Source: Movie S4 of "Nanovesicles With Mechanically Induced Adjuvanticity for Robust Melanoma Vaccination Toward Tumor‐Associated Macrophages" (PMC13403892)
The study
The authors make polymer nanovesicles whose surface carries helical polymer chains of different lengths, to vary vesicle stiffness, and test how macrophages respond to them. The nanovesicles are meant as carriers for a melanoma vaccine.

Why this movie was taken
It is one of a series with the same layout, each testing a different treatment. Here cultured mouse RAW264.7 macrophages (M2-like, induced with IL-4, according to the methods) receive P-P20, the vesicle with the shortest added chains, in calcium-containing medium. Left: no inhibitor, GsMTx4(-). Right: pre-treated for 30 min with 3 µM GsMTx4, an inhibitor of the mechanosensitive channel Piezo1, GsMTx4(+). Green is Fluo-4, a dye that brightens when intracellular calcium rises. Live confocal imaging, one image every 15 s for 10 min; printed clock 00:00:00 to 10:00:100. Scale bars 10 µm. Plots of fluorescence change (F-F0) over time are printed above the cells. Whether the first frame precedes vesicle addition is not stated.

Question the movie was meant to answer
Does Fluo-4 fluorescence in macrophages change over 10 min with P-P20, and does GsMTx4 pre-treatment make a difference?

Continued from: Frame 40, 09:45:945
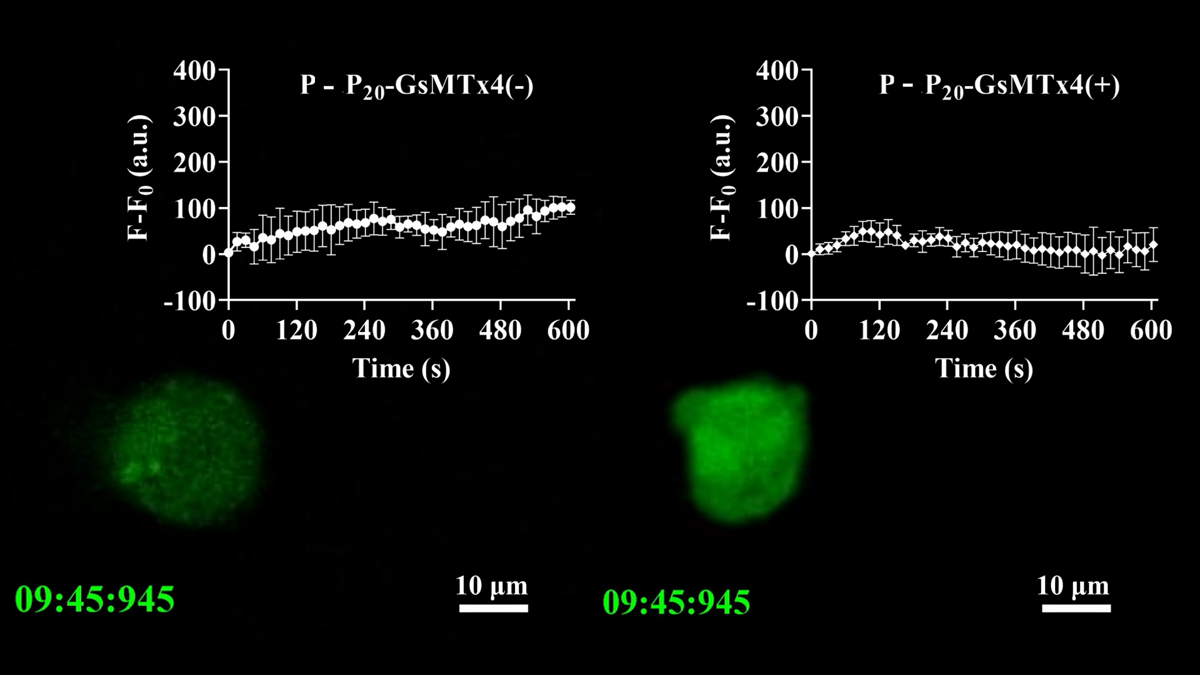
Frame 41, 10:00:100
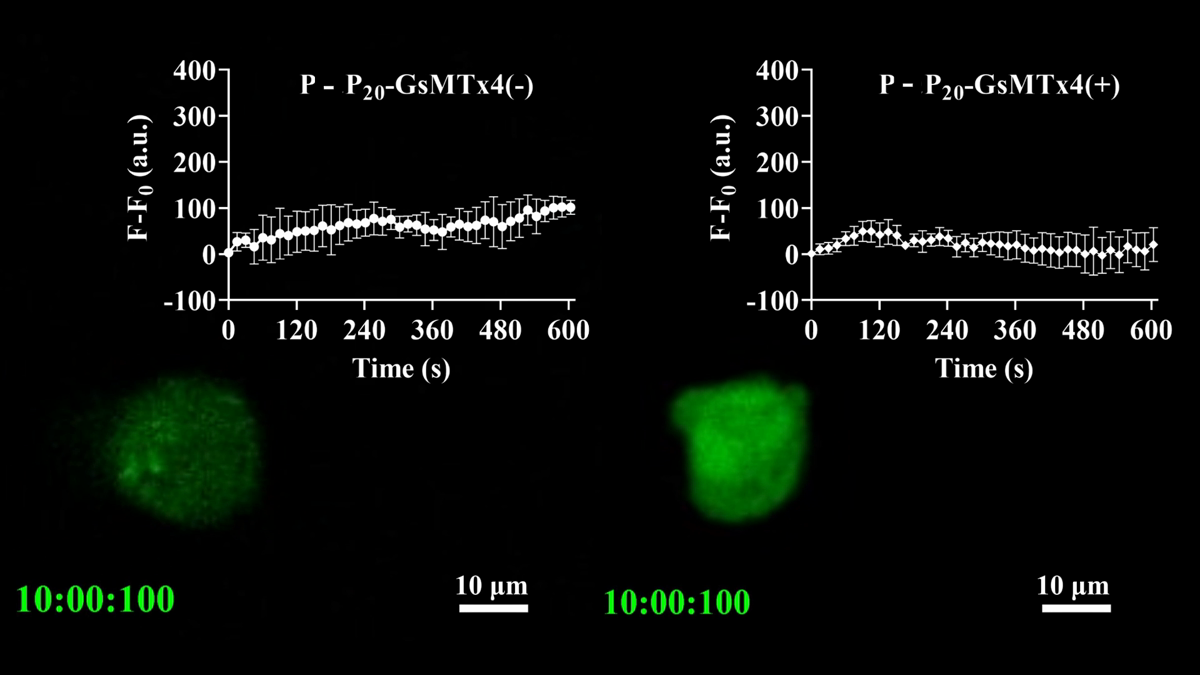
Untreated macrophages end the recording with a small, late Fluo-4 rise: their average levels off near 100 units, while the treated average ends near 20, still without overlapping error bars. In the series' PBS recording the untreated average ends near 20 and the GsMTx4 average near -60. P-P20 therefore goes with roughly 80 units more signal than PBS both with and without the inhibitor. This fits a slow, modest calcium entry with P-P20 that GsMTx4 may largely spare, while the inhibitor separately lowers resting entry or dye signal. Piezo1 remains possible, since block may be incomplete and GsMTx4 is not fully selective, but the gap alone does not show it.

Neither pictured macrophage changes much in these last 15 s. The untreated cell dims slightly, ending about 6% below its start, with its flank spots and outer haze still in place. The treated cell holds its gain of about 24%, the opposite of the plotted contrast, so the two cells do not represent their averages. It keeps its lobe and the small knob at its opposite upper corner, perhaps a new ruffle. Its earlier remodelling shows that the inhibitor left the cell edge active.

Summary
A resting macrophage keeps cytosolic calcium low by pumping it out or into the ER, so opening Piezo1 would let calcium in and brighten Fluo-4. With P-P20, neither pictured macrophage shows a surge. The plotted averages rise together at first, to about 50 units by 135 s. The untreated average then reaches about 75 near 255-285 s, dips to about 50 around 360 s and climbs unevenly to about 100 by 585-600 s. The GsMTx4-treated average peaks near 50 at about 90-105 s, then sinks to around zero to 20. A small, fluctuating calcium entry, mostly balanced by pumps, would probably explain the untreated rise.

The untreated cell wavers by up to about 10% without lasting gain, keeps bright flank spots, widens by about a tenth in area and, late on, gains a faint outer haze. The treated cell brightens gradually by about 24%, against its own average. It turns a small knob into a wedge (00:45), a blunt shoulder (03:30), a lobe (06:00) and a more projecting lobe (08:30), probably through actin remodelling, while its far side draws in.

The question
Partly. The averages suggest that Fluo-4 signal rises modestly with P-P20 and is lower with GsMTx4: about 100 versus 20 units at the end, without overlapping error bars. Through much of the middle the bars overlap or barely separate, and the early rise is shared. The companion PBS recording, however, ends near 20 without and -60 with the inhibitor, almost the same gap. P-P20 thus goes with about 80 units more signal than PBS in either condition, so GsMTx4 may lower the baseline rather than block the vesicle response. With the Piezo1 activator Yoda1, the same series shows a large rise (about 680 units at the end) that GsMTx4 cuts to about 220, so the assay can report a strong block. The pictured cells do not show the plotted contrast, and the treated one rises more than the untreated one. Cell numbers, starting fluorescence and the meaning of the error bars are not given. Without a confirmed baseline or Piezo1 knockout, the movie cannot assign the rise to Piezo1.

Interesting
1. The treated macrophage builds and keeps a lobe (02:15-10:00) while its opposite side withdraws by about 5 µm and its body shifts about 4 µm toward the lobe, so edge remodelling needs neither a large calcium rise nor full mechanosensitive channel activity. The shape change is clear, but its actin basis is a guess and stage drift may add to the shift. Image LifeAct with a calcium dye, with and without vesicles and GsMTx4.

2. The treated macrophage brightens by about 24%, most beneath its lobe, whereas the pictured GsMTx4-treated PBS cell loses about 27%. P-P20 may admit calcium by a route that GsMTx4 spares, or release it from the ER. The brightening is clear, but its cause is uncertain, since focus or dye distribution could contribute and each is one cell. Compare single-cell traces, calcium-free medium, ER depletion with thapsigargin and ratiometric Fura-2.

3. The untreated macrophage keeps a bright flank spot from at least 03:30 to the end, with a faint haze beyond that flank, plain from 09:00. Dye may sit in organelles beside a thin ruffle, perhaps where the cell takes up material. The spots are fairly certain, their identity is not, and focus may shape the haze. Use labelled P-P20, lysosome and membrane markers, and z-stacks.

